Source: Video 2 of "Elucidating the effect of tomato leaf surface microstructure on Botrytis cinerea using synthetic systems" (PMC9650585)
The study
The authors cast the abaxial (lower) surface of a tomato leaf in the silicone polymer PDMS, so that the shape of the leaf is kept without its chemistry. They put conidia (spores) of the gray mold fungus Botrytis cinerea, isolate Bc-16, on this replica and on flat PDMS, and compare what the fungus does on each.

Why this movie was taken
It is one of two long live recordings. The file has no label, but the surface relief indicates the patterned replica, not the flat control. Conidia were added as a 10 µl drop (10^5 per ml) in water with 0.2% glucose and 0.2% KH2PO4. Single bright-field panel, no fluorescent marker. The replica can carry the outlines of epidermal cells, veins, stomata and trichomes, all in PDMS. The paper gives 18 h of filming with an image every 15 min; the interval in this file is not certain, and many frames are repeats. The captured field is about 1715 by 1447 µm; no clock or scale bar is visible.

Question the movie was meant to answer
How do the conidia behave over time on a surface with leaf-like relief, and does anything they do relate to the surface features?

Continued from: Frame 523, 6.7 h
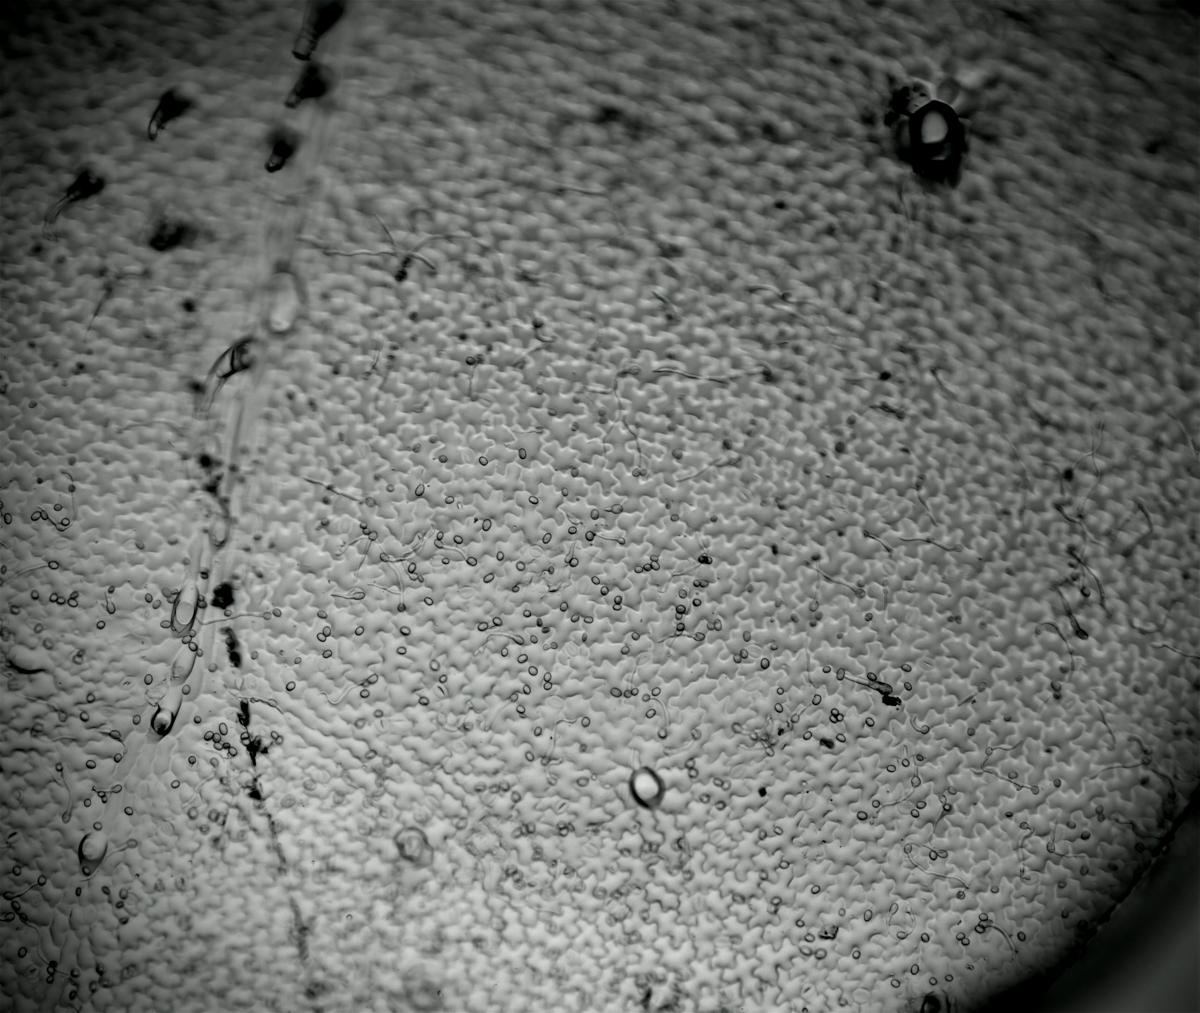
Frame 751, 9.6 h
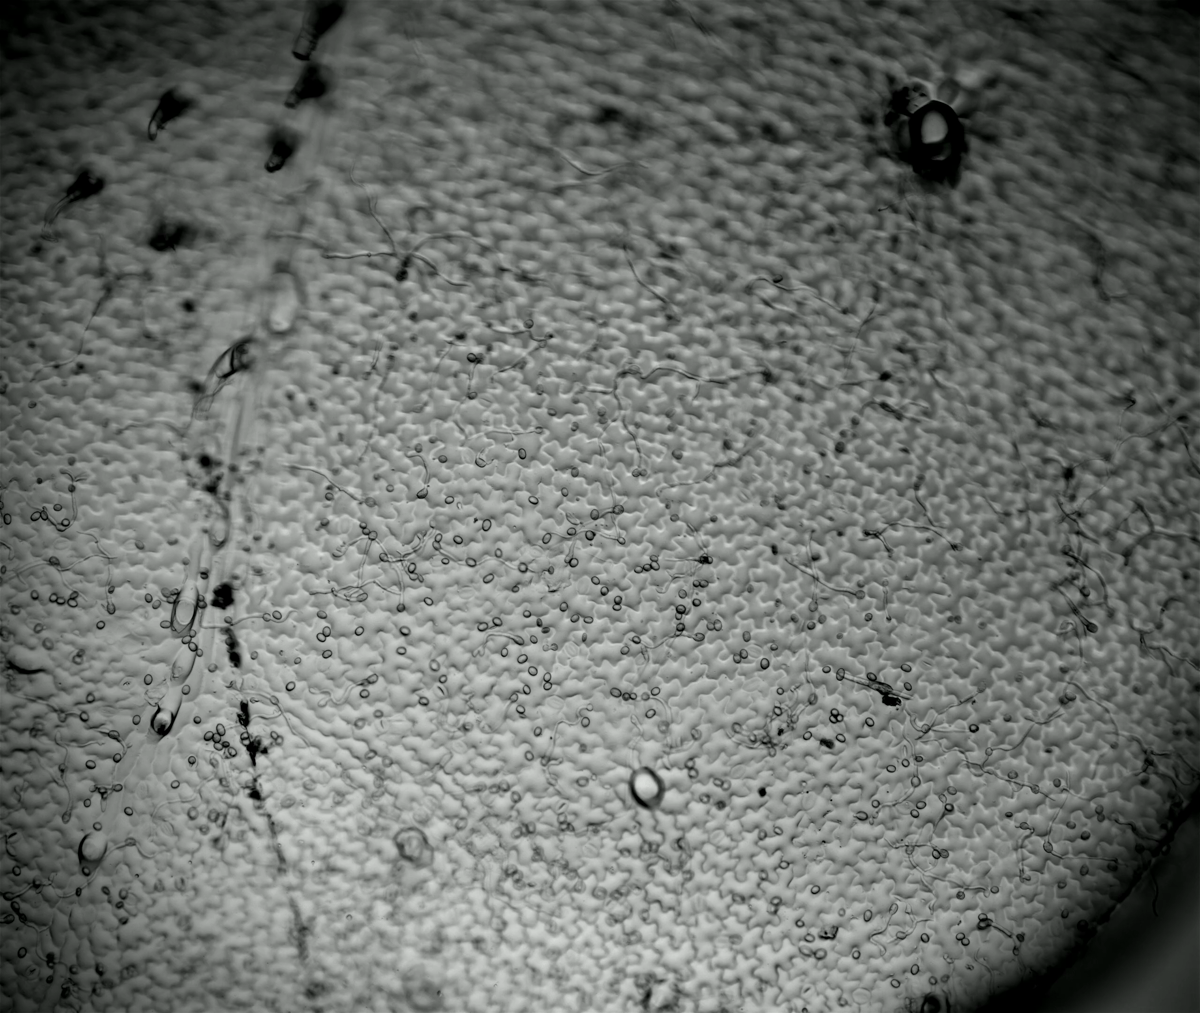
The germinated minority is building a sparse young mycelium, mainly by extending existing hyphae rather than recruiting many new spores. Above the pavement-cell field, one hypha barely visible at 6.7 h is now roughly 100 µm long, and toward the right margin a single arc has gained a side arm. That arm is probably a true branch, made when a second site of polarised secretion forms behind the tip. Another hypha emerges across the dark outer boundary near 7.2 h and extends about 70 µm beyond it by 9.5 h, so extension does not need the patterned surface there.

The relief can redirect a tip physically. The hypha stopped at the trichome foot turned by roughly a right angle by about 7.7 h and ran along the trichome's edge. Elsewhere hyphae still cross pavement-cell outlines at varied angles, so this looks like deflection by an obstacle rather than general guidance.

Growth is uneven: hyphae near the vein lengthened mostly before 8.6 h. There, short branches from one germling now lie side by side in a compact bundle beside its conidium. This could be an early infection structure or simply crowded branching.

Many conidia in the central field and the vein-side cluster are still bare, so the delay there looks lasting. Crowding, dormancy, poor viability and better oxygen near the margin are all possible causes.

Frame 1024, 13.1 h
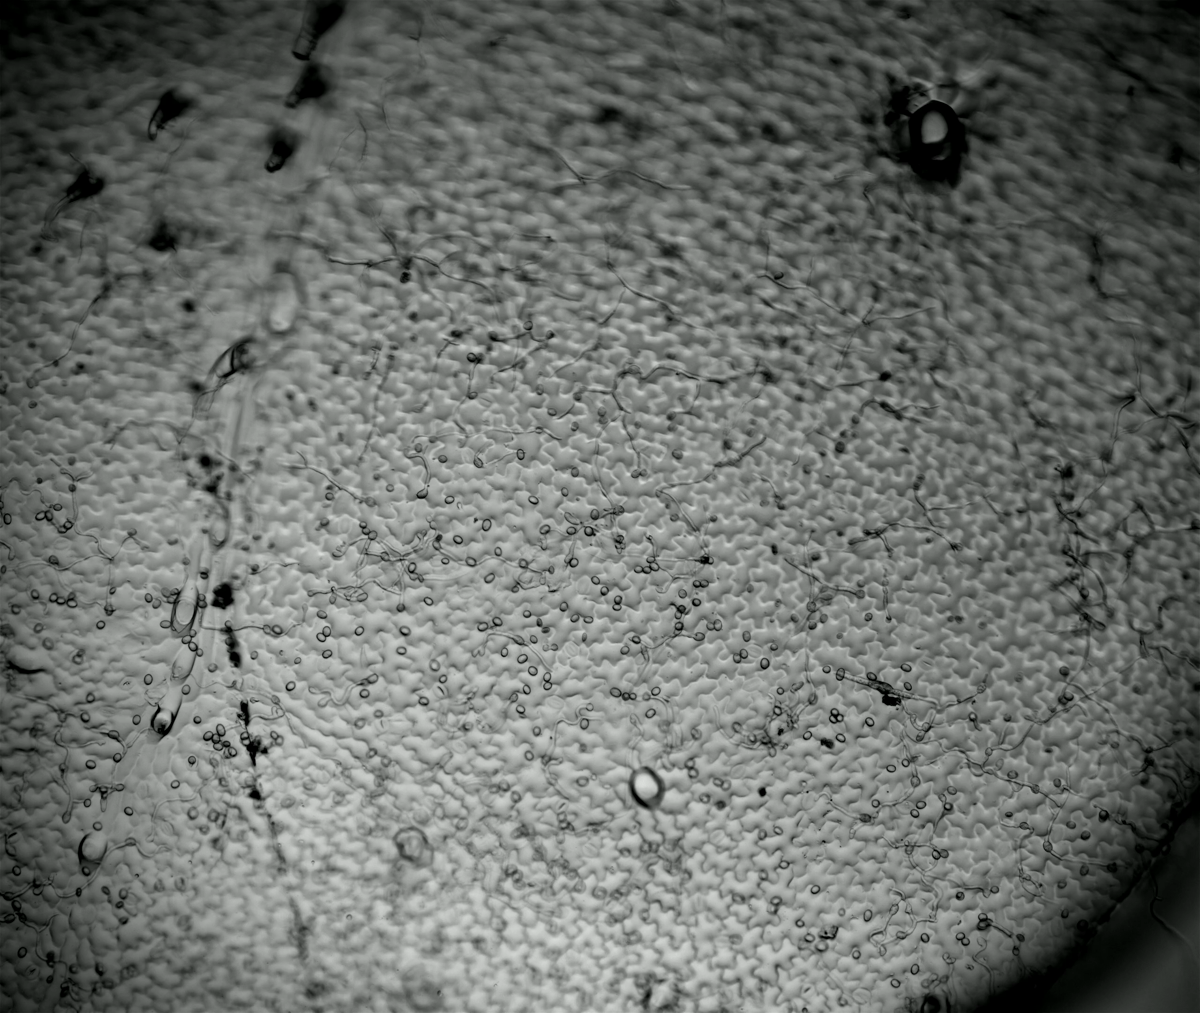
The germinated minority keeps widening its mycelium by tip growth and branching, while the ungerminated majority stays behind. In the upper, sparsely populated field, one hypha has gained roughly 70 to 100 µm since 9.6 h, an average of 20 to 30 µm per hour. Another now meets a forked junction with arms running in several directions. Hyphae toward the right margin have also extended into a more connected-looking network, though true branches, crossings and fusions cannot be separated there.

True branching is clear on the hypha that crossed the dark outer boundary, probably the edge of the drop or replica. By 13.1 h a short side arm has emerged from its older wall, well behind the tip, with no other hypha nearby to cross it. A second site of polarised secretion must therefore have formed.

Near the vein, tips advance little, with nutrient or oxygen limits as possible causes. The compact bundle there has instead filled in with more short, side-by-side branches, and a similar small cluster has formed in the central field. Such packed branching could be an early infection cushion, though no mature one is recognisable.

Most central and vein-side conidia remain bare. Hyphae still cross pavement-cell outlines without consistent guidance.

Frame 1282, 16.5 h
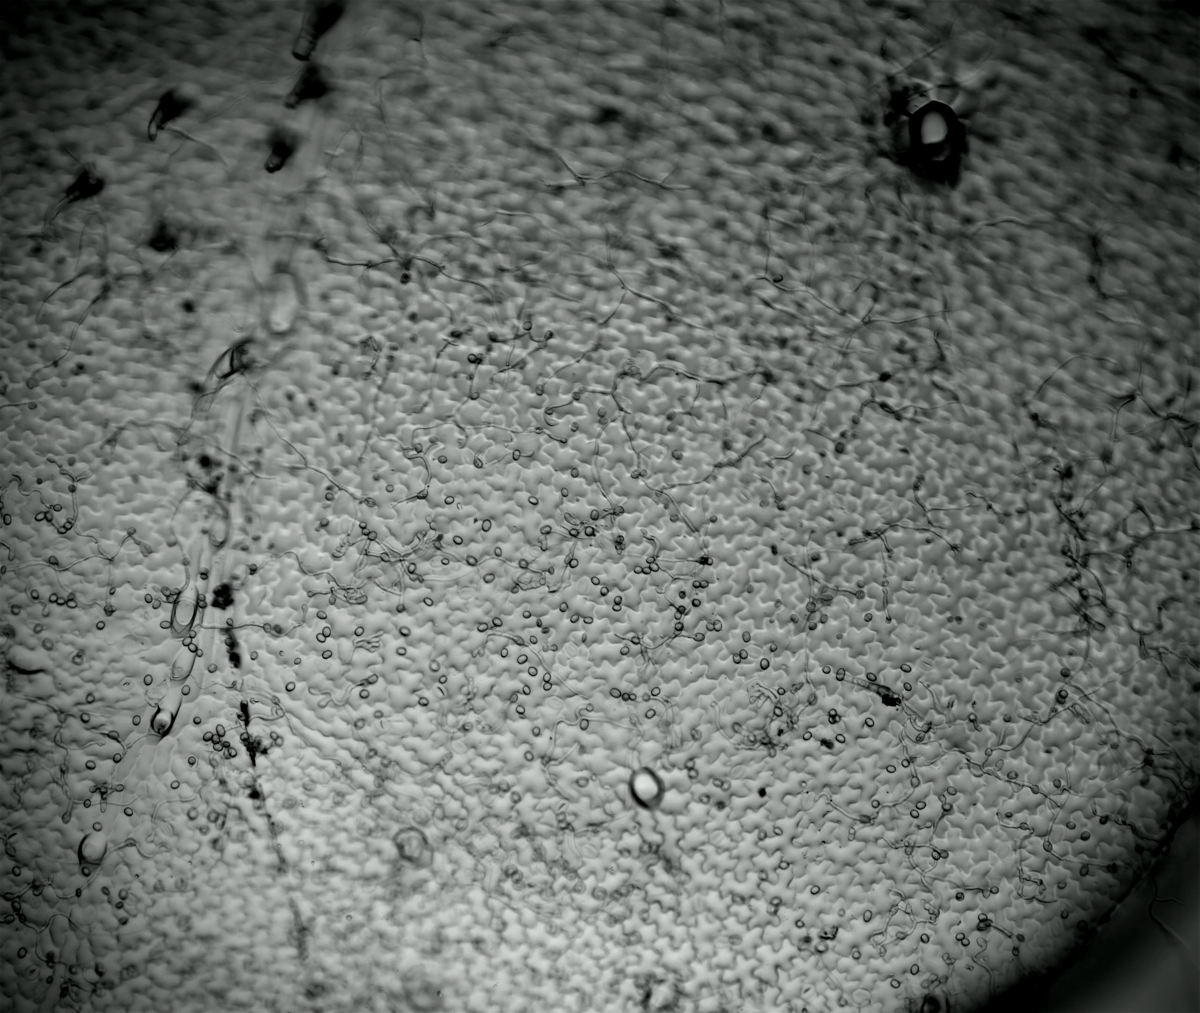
The mycelium is switching part of its growth from exploring to compact branching. Beside the dark body right of centre, two short parallel branches present by 14.2 h divide repeatedly between about 15.2 and 16.5 h, making a fan of finger-like tips about 40 µm across. A second fan forms right of the vein, and short fingers also appear in the lower right pavement-cell field. These are probably young infection cushions, which in other work are branched, claw-like clusters [PMC11766268] of aligned, finger-tip-like hyphae [PMC3485016]. No plant is present, so a hard surface appears enough to permit them here.

Some tips still explore. Toward the upper right, a hypha lengthens along a smooth arc at about 40 µm per hour, and the side branch beyond the dark boundary reaches about 40 µm. From a conidium just right of the vein, another grows some 65 µm away from the vein and reaches a neighbouring germling by 15.4 h; contact or fusion cannot be told apart.

Not every hypha is anchored. The long filament beside the dark debris has left its former path, which a growing tip cannot do, so an unattached part probably swung or lifted. A filament beside a vein trichome comes into view along much of its length, so it too may have shifted into focus.

Most central and vein-side conidia remain bare. Hyphae show no consistent tracking of cell borders.

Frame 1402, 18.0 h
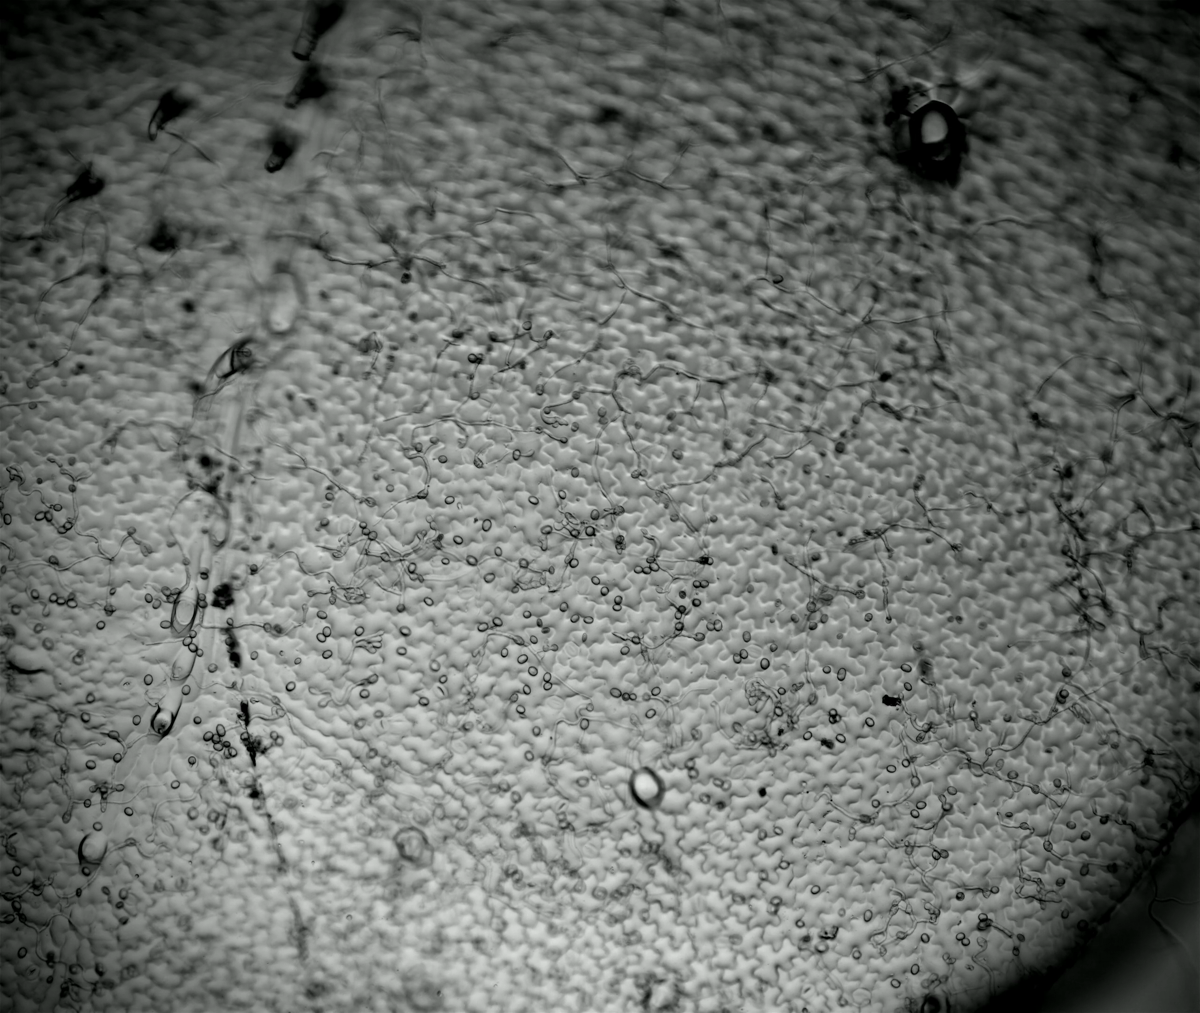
Exploratory growth is slowing while the compact branch clusters fill in. The arching hypha toward the upper right gains about 30 µm, most of it before 17.0 h, and then nearly stops. Not all tips have: the side branch beyond the dark boundary adds at least 20 µm. Glucose or oxygen running low could slow the others, though neither was measured.

The fans beside the dark body and right of the vein gain more finger-like tips and become denser without spreading much. Their shape fits early infection cushions. In other work, wild-type *B. cinerea* forms cushions on glass by about 18 h [PMC6637910], so leaf chemistry is not required and the timing is ordinary. Melanin, adhesion and penetration cannot be judged here.

The most abrupt change is mechanical. Over the pavement-cell relief to the lower right, the strand across a dark body and the elongated body it had grown from vanish together between 17.0 and 17.2 h, leaving the debris. A blurred object then appears nearby and stays. This is probably a whole germling coming loose and drifting out of focus, which supports weak anchorage.

Many central and vein-side conidia are still bare after 18 h. Germinated hyphae cross cell outlines at varied angles. The movie therefore shows growth and probable cushion initiation on leaf-like relief without obvious general guidance; subtler effects need the flat control and tip-level imaging.

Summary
*Botrytis cinerea* conidia settled from a sugar-phosphate drop and mostly kept their places on PDMS leaf relief. One already bore a germ tube at the start; it grew from about 35 to 70 µm by 1.0 h, some 35 µm per hour, while nearly all others were smooth ovals in a pre-germination lag. More germinated one by one from about 1.3 h, and by 4.4 h a minority had tubes. From 6.7 to 13.1 h these became curving, branched hyphae, with tips advancing roughly 15 to 35 µm per hour. This fits tip growth, in which turgor and targeted secretion extend the wall at one end. From about 14 h some hyphae divided repeatedly into compact, finger-like fans, probably early infection cushions. Exploratory extension slowed toward 18.0 h, perhaps through glucose or oxygen limitation, while most central conidia stayed bare. Attachment was weak: a tube swung at 2.6 to 3.1 h, and a whole germling probably came loose at 17.0 to 17.2 h.

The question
The movie partly answers it. The time course is clear: one early germling, staggered germination (1.3 h onward), a sparse branched mycelium (13.1 h), then compact fans and slowing (14 to 18 h). Most behaviour shows no obvious relation to relief: conidia do not gather at features and hyphae cross pavement-cell outlines at varied angles. One clear exception is physical. A hypha crossing the vein met a trichome foot, pushed its own spore back about 20 µm between 6.2 and 6.7 h, then ran along the trichome edge. The companion recording on a smooth surface also shows staggered germination, many bare conidia and finger-like clusters by 13 to 18 h, so none of these needs relief. Its spores are denser, so rates and cushion numbers cannot be compared directly, and weak guidance could be missed.

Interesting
1. Probable infection cushions form without a plant. A fan about 40 µm across beside a dark body right of centre grew from two parallel branches at 14.2 h to many fingers by 18.0 h, with a similar one right of the vein. The branching is certain, the cushion identity fairly likely: wild-type cushions form on glass at about 18 h [PMC6637910]. Wall and melanin staining with confocal imaging would test it.

2. Germination is patchy. In one sharp central patch roughly one in eight conidia had germinated by 4.4 h and about a third by 18.0 h. Self-inhibition, oxygen limitation or poor viability could explain this. The pattern is fairly sure, the cause is not. Vary spore density and drop depth, and stain for viability.

3. Relief may trap air. The opaque patch by the vein cleared by 0.3 h, with a smaller step near 2.3 h. Topography could thus decide where spores meet wet surface. I am moderately sure; repeat with degassed or plasma-treated replicas, imaging the air-water interface.

